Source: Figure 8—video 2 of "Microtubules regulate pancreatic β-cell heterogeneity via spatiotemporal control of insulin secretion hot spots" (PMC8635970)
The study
The authors attach whole mouse islets to a coverslip coated with vascular extracellular matrix, change the microtubules with drugs, and map single insulin secretion events in β-cells at the attached side.

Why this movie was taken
It belongs to a set in which KCl, which depolarises the membrane and forces calcium influx, is used as the stimulus alone or with glucose. Here both are given together. Left: islet pre-treated with DMSO (solvent control). Right: islet pre-treated with nocodazole, which depolymerises microtubules. The caption calls these examples of big islets. The grey signal is FluoZin-3, a dye that stays outside cells and fluoresces on binding zinc, which is packed with insulin in granules; a brief flash represents one secretion event. TIRF imaging, so only the layer next to the glass is seen. Each frame is a five-frame projection covering 500 ms; the printed clock (min:s) runs from 00:00 to 02:29 after stimulation. Scale bar 10 µm. Cell outlines are not marked.

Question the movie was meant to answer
When and where do secretion events occur after combined KCl and glucose stimulation, and how do islets with and without microtubules compare?

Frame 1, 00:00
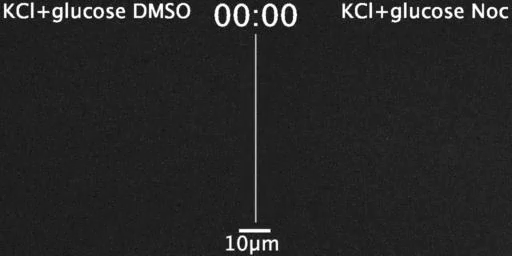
The β-cells of each islet rest on vascular matrix, which stands in for the capillary basement membrane toward which they normally release insulin. Each cell stores insulin crystallised with zinc in granules, only some of which are docked at the membrane and ready to fuse. Normally, glucose metabolism raises ATP, closes K-ATP channels and depolarises the cell; calcium then enters through voltage-gated channels and triggers SNARE-driven fusion. KCl depolarises the membrane directly, while the added glucose still supplies metabolic signals that, in other work, amplify release and refill the ready pool. Microtubules carry granules, and earlier β-cell studies suggest that the dense network can also withdraw them from the membrane. Comparing the DMSO islet with the nocodazole islet therefore asks whether microtubules still limit where and how often granules fuse once calcium entry is forced.

At 00:00 neither islet shows secretion at its attached face: FluoZin-3 gives only a faint, even background, with no focal zinc flash in this 500 ms window. Depolarisation has probably not yet reached these cells, or calcium has not yet triggered fusion here. Losing microtubules has not produced visible release at this instant, though one window cannot exclude rare basal events, and release away from the glass would go unseen.

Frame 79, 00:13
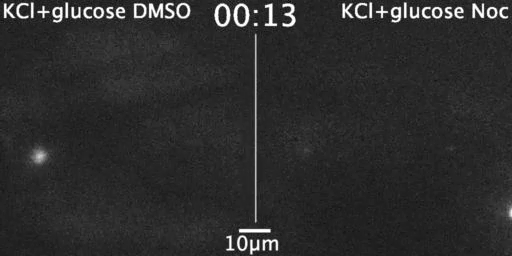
Calcium-triggered exocytosis has now begun in both islets almost together. After a glow at the nocodazole islet's field edge from about 00:03, weak focal zinc releases appear in both islets at 00:05, and bright ones by 00:07. A lag of seconds fits the time KCl needs to reach and depolarise cells under the islet. Granules fusing this early were probably already docked and primed, so they would need no microtubule transport.

Without microtubules, release recurs within small areas: a zinc patch about 10 µm wide glows from 00:08 to 00:12 around repeated flashes, while others fire nearby and at the field's edge. This could reflect a few responsive cells or favoured fusion zones. The DMSO islet fires at separate points, with bright flashes at 00:07, 00:10, 00:11 and 00:13; two, at 00:07 and 00:10, lie within about 2 µm, so it too may reuse a fusion zone. Haze rises equally beneath both islets, probably because zinc released outside the TIRF layer diffuses in. The nocodazole islet gives about twice as many clear flashes (16 against 7), which hints at easier release, but one pair cannot show the cause.

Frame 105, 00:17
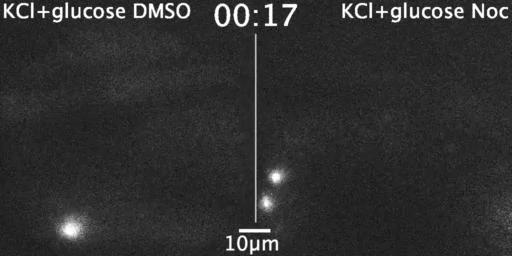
Calcium-triggered exocytosis continues in both islets, and without microtubules it now comes in local bursts. One small region of the nocodazole islet, where flashes also occurred between 00:06 and 00:09, releases zinc at 00:15, 00:16 and then from two sites at once at 00:17. These sites are several to about 17 µm apart, so they are probably separate granules fusing in one β-cell or adjacent cells, not one granule moving. The sharp core of a flash usually lasts one 500 ms window, as zinc diffuses away, although a dark imprint at some sites suggests background subtraction sharpens the loss.

The cells at that islet's edge also fire again, with a very bright release at 00:16 that leaves mainly haze by 00:17; several granules fusing nearly together could explain it.

The DMSO islet releases at one edge around 00:14–00:15, faintly elsewhere at 00:16, and strongly at 00:17, this time within about 2 µm of its own 00:07 and 00:10 flashes. Microtubules therefore do not block forced release, nor repeated use of one zone. Their loss may leave more granules available at the membrane, but variation between cells or islets could also explain the difference.

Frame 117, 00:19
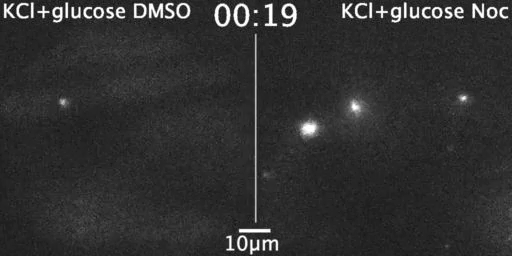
Release is recruiting more β-cells in the nocodazole islet: at 00:19 zinc escapes almost together from three bright sites and at least one faint one. The bright sites span about 50 µm, several cell widths, so calcium has probably triggered fusion in several cells at once, through shared KCl depolarisation, electrical coupling or chance. The earlier burst region is still active beside its 00:17 sites. One spot there flashes at 00:18, goes dark, then flashes weakly again at 00:19, which suggests either successive granules using a favoured fusion site or one pore reopening. Cells at the field's edge also fire again at 00:18.

In the DMSO islet, the strong 00:17 release disperses within about a second. Another granule then fuses about 10 µm away, and a weaker one fuses at 00:19 in a distant region. Local repetition is therefore not exclusive to microtubule loss. The nocodazole islet releases more here, consistent with microtubules restraining granule availability, but one islet pair cannot establish that.

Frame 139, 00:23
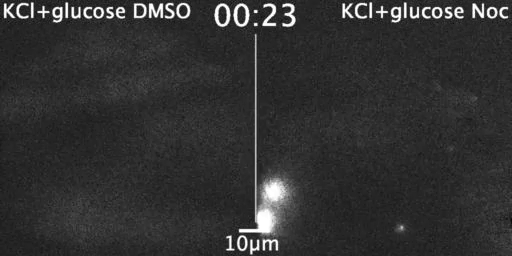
Without microtubules, β-cells keep releasing granules in repeated local bursts, while the DMSO islet releases far less often at its attached face: a weak spot at 00:20 and one very bright flash about 9 µm from it at 00:21. In the nocodazole islet, one of the 00:19 sites brightens at 00:20, and another release appears about 7 µm from it at 00:22. Elsewhere, zinc escapes from about four points at 00:21; another release about 1 µm from one of these spreads into a wide halo at 00:22, then two very bright releases about 12 µm apart erupt at 00:23, one about 6 µm from it. Their separation fits different granules in one β-cell or two neighbours. Their large size could mean several granules fusing nearly together, but one large discharge spreading during the 500 ms window would also look broad. Cells at the field's edge also fire strongly at 00:22.

Such recurrence probably needs sustained calcium entry and more granules becoming available, without microtubule transport. The bright DMSO flash shows that its ready pool is not empty, so its lower rate here, 2 clear flashes against 13, fits granules being withheld or fewer responsive cells.

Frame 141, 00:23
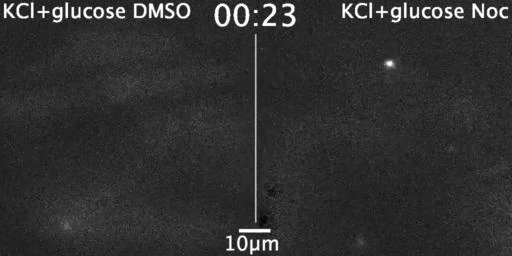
The nocodazole islet's large release stops abruptly, and secretion shifts to other β-cells. The two very bright sites are gone by the next window, leaving dark imprints, so that burst was brief, although background subtraction may hide lingering zinc. A compact, bright flash now appears roughly 55 µm away, several cell widths, so a different cell is almost certainly releasing. Its small, sharp profile fits one granule, or a few, emptying, whereas the earlier broad patches reflect more zinc, from one large discharge or several granules. The compact release beside the earlier burst has also ended, and a faint one appears about 14 µm from it. Depolarisation is shared, so this switching probably reflects which cells have primed granules and enough local calcium at that moment.

In the DMSO islet, a weak zinc spot appears within about 2 µm of the site that fired at 00:07, 00:10 and 00:17. A small fusion or partial release in a favoured zone would explain it, which again suggests that the cell there still has granules to release.

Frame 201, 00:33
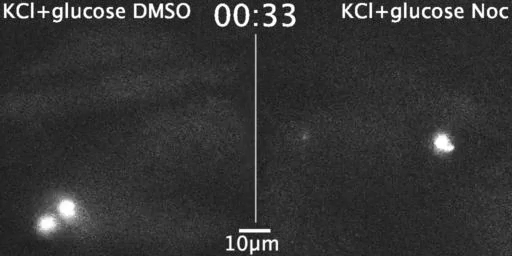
The DMSO islet's β-cells now release often, so they were not exhausted; about 12 clear flashes against 17 without microtubules. Two sites fire at 00:27, one of them the zone used at 00:17, and another, over 60 µm away, fires at 00:28. Flashes about 3 µm apart follow at 00:30 and 00:31, with one in a distant cell at 00:31 between them. At 00:33 a strong pair erupts about 10 µm apart, one of them about 2 µm from the later 00:31 flash. One β-cell or two neighbours there probably keep enough local calcium and primed granules to fire repeatedly.

Without microtubules, strong releases occur at three sites around 00:25, at 00:29 and 00:30, and at the field's edge; one at 00:30 lies about 3 µm from a 00:23 burst site, suggesting a reusable fusion zone. At 00:33 a large two-lobed burst erupts; its smaller lobe lies where a dim spot has persisted since the first seconds of the movie. That spot might be zinc seeping through a narrow pore, or a fixed fluorescent residue. Local bursting therefore does not require microtubule loss.

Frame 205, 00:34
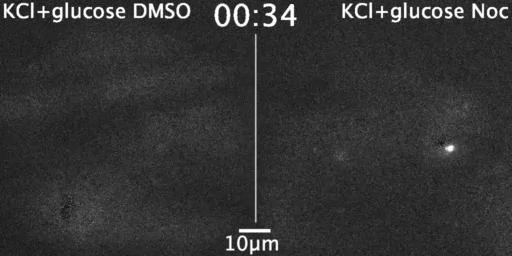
The DMSO islet's paired burst ends within about half a second, so the β-cell or neighbouring cells there released a brief packet of granules rather than secreting continuously. Both sites go dark, and only a very weak extra glow surrounds them; the broad haze nearby was already present before the burst. Zinc has therefore spread too thinly to see, and the dark imprints point to background subtraction hiding some of what remains.

Without microtubules, the larger lobe of the 00:33 burst also shuts off, leaving a halo that fades over about 10 µm, which shows zinc diffusing in the gap between cell and matrix. Its smaller neighbour, about 4 µm away, still releases zinc as a compact, bright spot. A fixed residue alone would not brighten like this; a granule emptying slowly through a narrow pore, or successive granules using one fusion site, fits better. Elsewhere, the faint 00:33 spot fades, and another appears about 13 µm away, perhaps a weak release. Both islets have now shown brief local bursts; this second adds only a longer-lasting site in the nocodazole islet.

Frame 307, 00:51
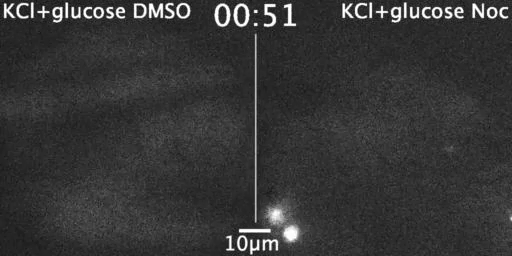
Depolarised β-cells keep recruiting granules almost a minute into the stimulus, and the two islets now release equally often, about 21 clear flashes with microtubules and 22 without. In the DMSO islet, the zone used at 00:17 and 00:27 fires again at 00:35, and the 00:33 burst region at 00:36 and 00:43. Other regions join: bright flashes appear at 00:37, 00:39 and 00:42, the last within about 1 µm of a 00:28 flash. Activity weakens after 00:45, though small flashes continue at 00:49 and 00:50. Release thus moves between cells while returning to favoured zones.

Without microtubules, a bright release with a cloud about 10 µm wide appears at 00:39, and another about 3 µm away fires across two windows at 00:46–00:47. The larger lobe of the 00:33 burst refires within about 1 µm at 00:40. At 00:51 two bright releases about 9 µm apart erupt over 30 µm away, one within about 1 µm of a 00:49 flash, while the edge site active at 00:39 glows again.

Such precise repeats fit fixed fusion sites supplied with new granules, with or without microtubules. The long-lasting spot beside the 00:33 burst remains visible, which leaves slow leakage or undissolved granule core possible.

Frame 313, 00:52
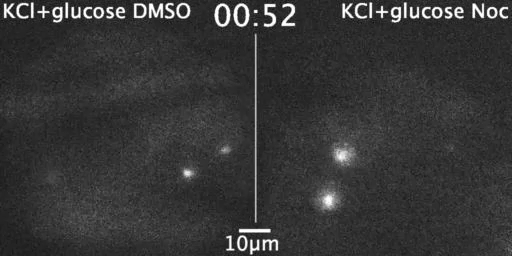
Both islets release at once, so the depolarised DMSO β-cells remain able to fire. One DMSO site flashes late in 00:51 with a fainter companion about 5 µm away. It is still bright at 00:52, so its granule is probably emptying slowly, or a second one is fusing there; a flash at 00:43 within about 1 µm makes a reused fusion site plausible. By then a new, weaker release has appeared about 14 µm away, probably in a neighbouring cell.

Without microtubules, the paired 00:51 burst and the edge site shut off within about half a second. After a near-silent moment with one weak spot, two strong releases erupt about 15 µm apart, the nearer about 17 µm from the earlier pair, so other cells have probably taken over. Their bright cores and wide halos fit zinc spreading from a point during the 500 ms projection. Flash size therefore says little about how many granules fused, and the bright flashes seen so far reach similar sizes in both islets.

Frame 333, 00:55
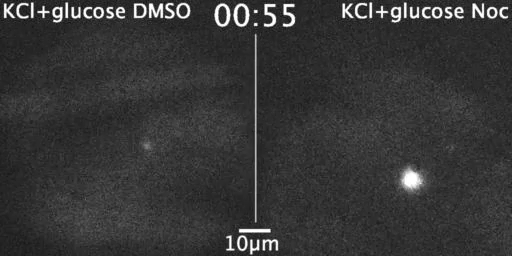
Release by the nocodazole islet's β-cells is also intermittent, so pauses do not require microtubules. Both strong 00:52 releases end within about half a second, and the attached face then shows no strong flash until two at 00:55. The second, very bright, lies more than 20 µm from the first and from either 00:52 site, probably in another cell. KCl depolarisation is shared, so the pause more likely reflects scarce primed granules, fluctuating local calcium or chance than failure of the stimulus. This flash's brightness fits a rapid, large zinc discharge, but cannot show how many granules fused.

The DMSO islet meanwhile releases strongly at 00:53, within about 2 µm of its 00:28 and 00:42 flashes, so one zone there has fired at least three times. Weaker releases follow at scattered places: about 5 µm from its former main site at 00:54, at two points some 50 µm away later that second, then at two more at 00:55. These may be small or partial releases, or fusion deeper in the gap, so dimness does not prove that microtubules restrict cargo.

A faint spot in the nocodazole islet stays put while the bright releases come and go, which favours residue or slow leakage over fresh fusion.

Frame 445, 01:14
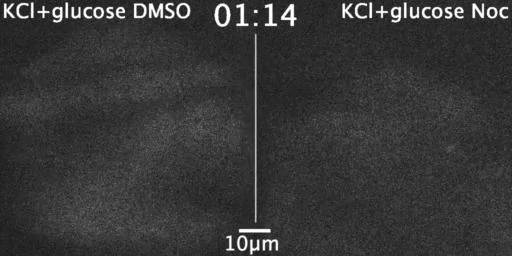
With microtubules intact, β-cells now release at least as often as those without: about 25 clear flashes against 18 in this interval, so neither islet is running down yet. At 01:00 both islets fire from several places within one window. In the DMSO islet at least four sites spread over about 60 µm must belong to several cells, which fits shared depolarisation or electrical coupling raising calcium together; coincidence between the two separate islets is probably chance. Strong DMSO flashes follow at 01:02, 01:03 and 01:08, several from zones used earlier: one at 01:00 lies within about 1 µm of a 00:53 flash's neighbour zone and another at 00:59 returns to the 00:51 site.

Without microtubules, three sites flash at 01:00, others at 01:01, 01:04, 01:08 and 01:12. The 01:04 release is about 30 µm from the 00:55 site, so different cells continue to take over; one at 01:10 lies about 2 µm from the 01:01 flash, possibly a reused fusion zone.

At 01:14 neither islet shows fresh release. The early nocodazole excess is absent here, which suggests that forced calcium entry can drive comparable release from granules that are already available. The fixed faint spot persists between flashes.

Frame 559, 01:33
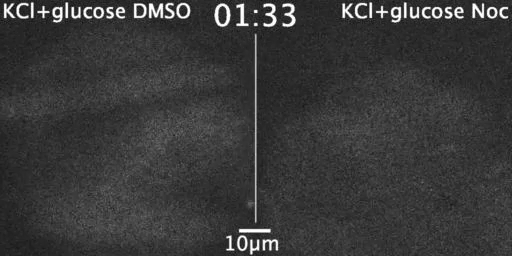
Without microtubules, β-cells again release more often, about 16 clear flashes against 7, while the DMSO islet fires occasionally but strongly. In the nocodazole islet, the long-lived faint spot itself flares at 01:14–01:15 with no burst beside it, so residue relabelled by neighbouring zinc cannot explain it; a fusion site used by a new granule, or a slow pore opening wider, fits better. A site near the field's edge flashes at 01:15, 01:17 and 01:20 within about 2 µm, a favoured fusion zone probably used by successive granules. Two releases about 33 µm apart at 01:17 almost certainly come from different cells, and bright flashes continue elsewhere at 01:25, 01:27, 01:30 and 01:31.

The DMSO islet releases at 01:15 from two sites about 10 µm apart, then very brightly at 01:24 and 01:25 from sites some 17 µm apart. Its cells therefore keep primed granules but use them less often here. The renewed excess fits granules freed from microtubules refilling the ready pool, though calcium differences between islets could do the same. The faint spot only fluctuates, and remains detectable around 01:33.

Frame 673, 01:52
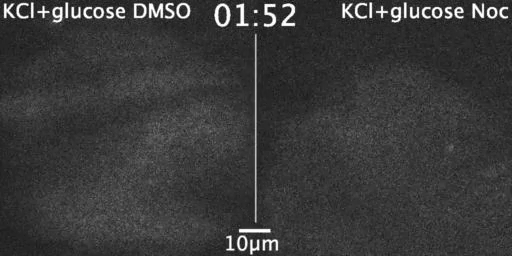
Secretion is strong in the nocodazole islet and recovers in the DMSO islet, about 23 clear flashes against 11. Without microtubules, very bright release at the field's edge at 01:34 is followed at 01:36 by a two-lobed burst; its smaller lobe coincides with the long-lived faint spot, and the larger lies about 5 µm away. Both places fire again at 01:37, so two neighbouring fusion zones probably receive successive granules. Bright flashes elsewhere at 01:36, 01:37, 01:39, 01:40, 01:47, 01:48 and 01:50 show several cells taking part.

From 01:42 to 01:46 the DMSO islet leads, with bright flashes at 01:42 and 01:45 and weaker ones elsewhere, then two more at 01:48. One of its zones, used repeatedly before 00:36, fires at 01:37, again at 01:44 and brightly at 01:52. Granules there continue to be primed with microtubules intact, and the site outlasts a silence of about a minute.

The faint spot returns to its usual dim level after each flare and stays in place. A fusion site with slow leakage between granules fits this better than residue dissolving or bleaching.

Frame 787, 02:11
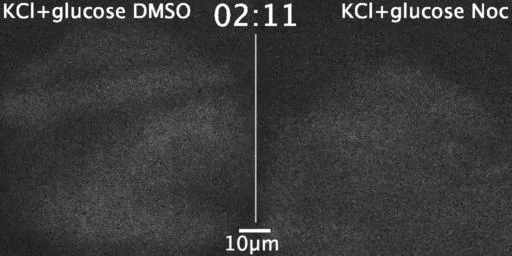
Secretion at the attached face has thinned in both islets, two minutes into depolarisation, but cells without microtubules still fire about twice as often, 16 clear flashes against 8. The DMSO islet releases at 01:55, 02:03, 02:04 and 02:05, the brightest near its margin and the sites tens of micrometres apart, so different β-cells probably each fused a granule. Without microtubules, an edge zone active at 01:20 flashes again at 01:56, 01:59 and 02:06, still within about 2 µm. From 02:06 to 02:09 a bout then spreads over several cells: very bright releases at two distant sites at 02:06, three more at 02:07 and another very bright one at 02:08.

The decline in both islets fits small, slowly refilled ready pools or weaker calcium entry; in an insulin-secreting cell line, calcium-current inactivation explained falling release better than pool depletion did [PMC4126658]. Repeated firing at fixed zones suggests that some sites are still resupplied without microtubule tracks.

The faint spot stays in place and fluctuates around the same dim level, so neither steady fading nor loss of its zinc is evident. By 02:11 both islets are quiet.

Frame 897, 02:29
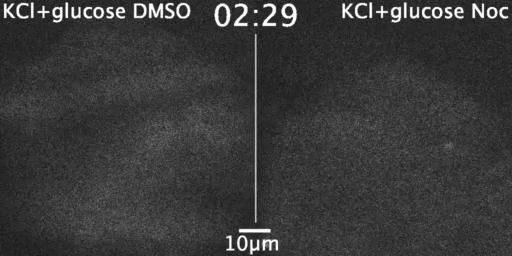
Late in the stimulus β-cells of both islets still fuse granules one at a time, now at the same low rate, about 7 clear flashes each, so intact microtubules neither prevent nor are needed for sustained, sparse release. In the DMSO islet, bright flashes appear at 02:19, 02:23, 02:25 and 02:28, with a weaker one at 02:26 about 70 µm from the 02:23 site, certainly in another cell. The 02:28 flash lies about 1 µm from the 01:52 one, in a zone first used at 00:07; refilling of a small ready pool at a fixed site probably supplies it.

Without microtubules, compact releases appear at 02:11, 02:16 and 02:21 in widely separated places, and small ones near the field's edge at 02:22, but none is as bright as the flashes of 02:06–02:08. Its easily released granules may now be depleted, or calcium entry may have weakened; either could bring the islets level.

The long-lived faint spot brightens once more at 02:17 with no burst beside it, then returns to its dim level and remains at 02:29. That favours small repeated fusions or fluctuating leakage at a fixed site over fading residue.

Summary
Β-cells hold insulin and zinc in granules; KCl depolarises them, calcium enters and SNARE proteins fuse primed granules, while glucose is known from other work to support refilling. Neither islet released zinc at 00:00. Weak focal release appeared in both at 00:05 and bright flashes by 00:07, probably from docked granules. Without microtubules, cells released in repeated local bursts, strongest from 00:15 to 00:30 (about 35 clear flashes against 12 with DMSO). The DMSO islet then caught up: from 00:30 to 01:15 it gave about 59 clear flashes against 52. Afterwards both slowed, the nocodazole islet less (61 against 33), until both were sparse and level after 02:11. Flashes usually lasted one 500 ms window, moved between distant regions, probably different cells, and often returned to the same few places. Slow refilling of a small ready pool, or weakening calcium entry, probably explains the decline.

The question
Partly answered. Onset is nearly simultaneous, within about 7 s, and release continues to the end. It occurs at scattered, shifting points with repeatedly used zones in both islets, so forced secretion and local clustering do not require microtubule loss. The nocodazole islet gives about 1.5 times as many clear flashes overall (165 against 112, leaving out its bright field edge), mainly before 00:30 and from 01:15 to 02:11 (compare 00:23); there is no excess from 00:30 to 01:15. Bright flashes reach similar sizes in both. This is consistent with microtubules withdrawing granules from release sites, as proposed from other work [PMC9305484]. However, in the same study's example pairs, a small nocodazole islet also led with KCl and glucose, whereas with KCl alone the DMSO islet released more. One pair per condition and unmarked cells cannot separate microtubule effects from differences between islets.

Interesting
1. Release pauses and shifts between regions despite shared depolarisation. Cells may differ in primed granules or local calcium. Shifting is clear, cause uncertain. Test: image calcium and FluoZin-3 together with cell membranes marked.

2. Fusion sites are reused with and without microtubules. About two thirds of clear flashes in each islet (65% DMSO, 72% nocodazole) lie within 2 µm of another fired more than a second apart, against about 30% when positions are blurred by about 6 µm. One DMSO zone fired from 00:07 to 02:28. In the nocodazole islet, a faint fixed spot visible from the first seconds to 02:29 flared at 00:34, 00:41, 01:14, 01:36, 01:37 and 02:17, twice with no burst beside it, so relabelled residue is unlikely. Hot spots built on scaffolds such as ELKS and liprins are known [PMC10250740]. Reuse is highly likely; whether the spot leaks between fusions is open. Test: label scaffolds and granule membrane, and add a zinc chelator.

3. Haze rises equally beneath both islets over the first minute and then levels off. Zinc from other cell faces may collect in the gap, so events at the glass may undercount total secretion in both. Low confidence, because background processing could contribute. Test: image raw signal at several depths, with an impermeant chelator.

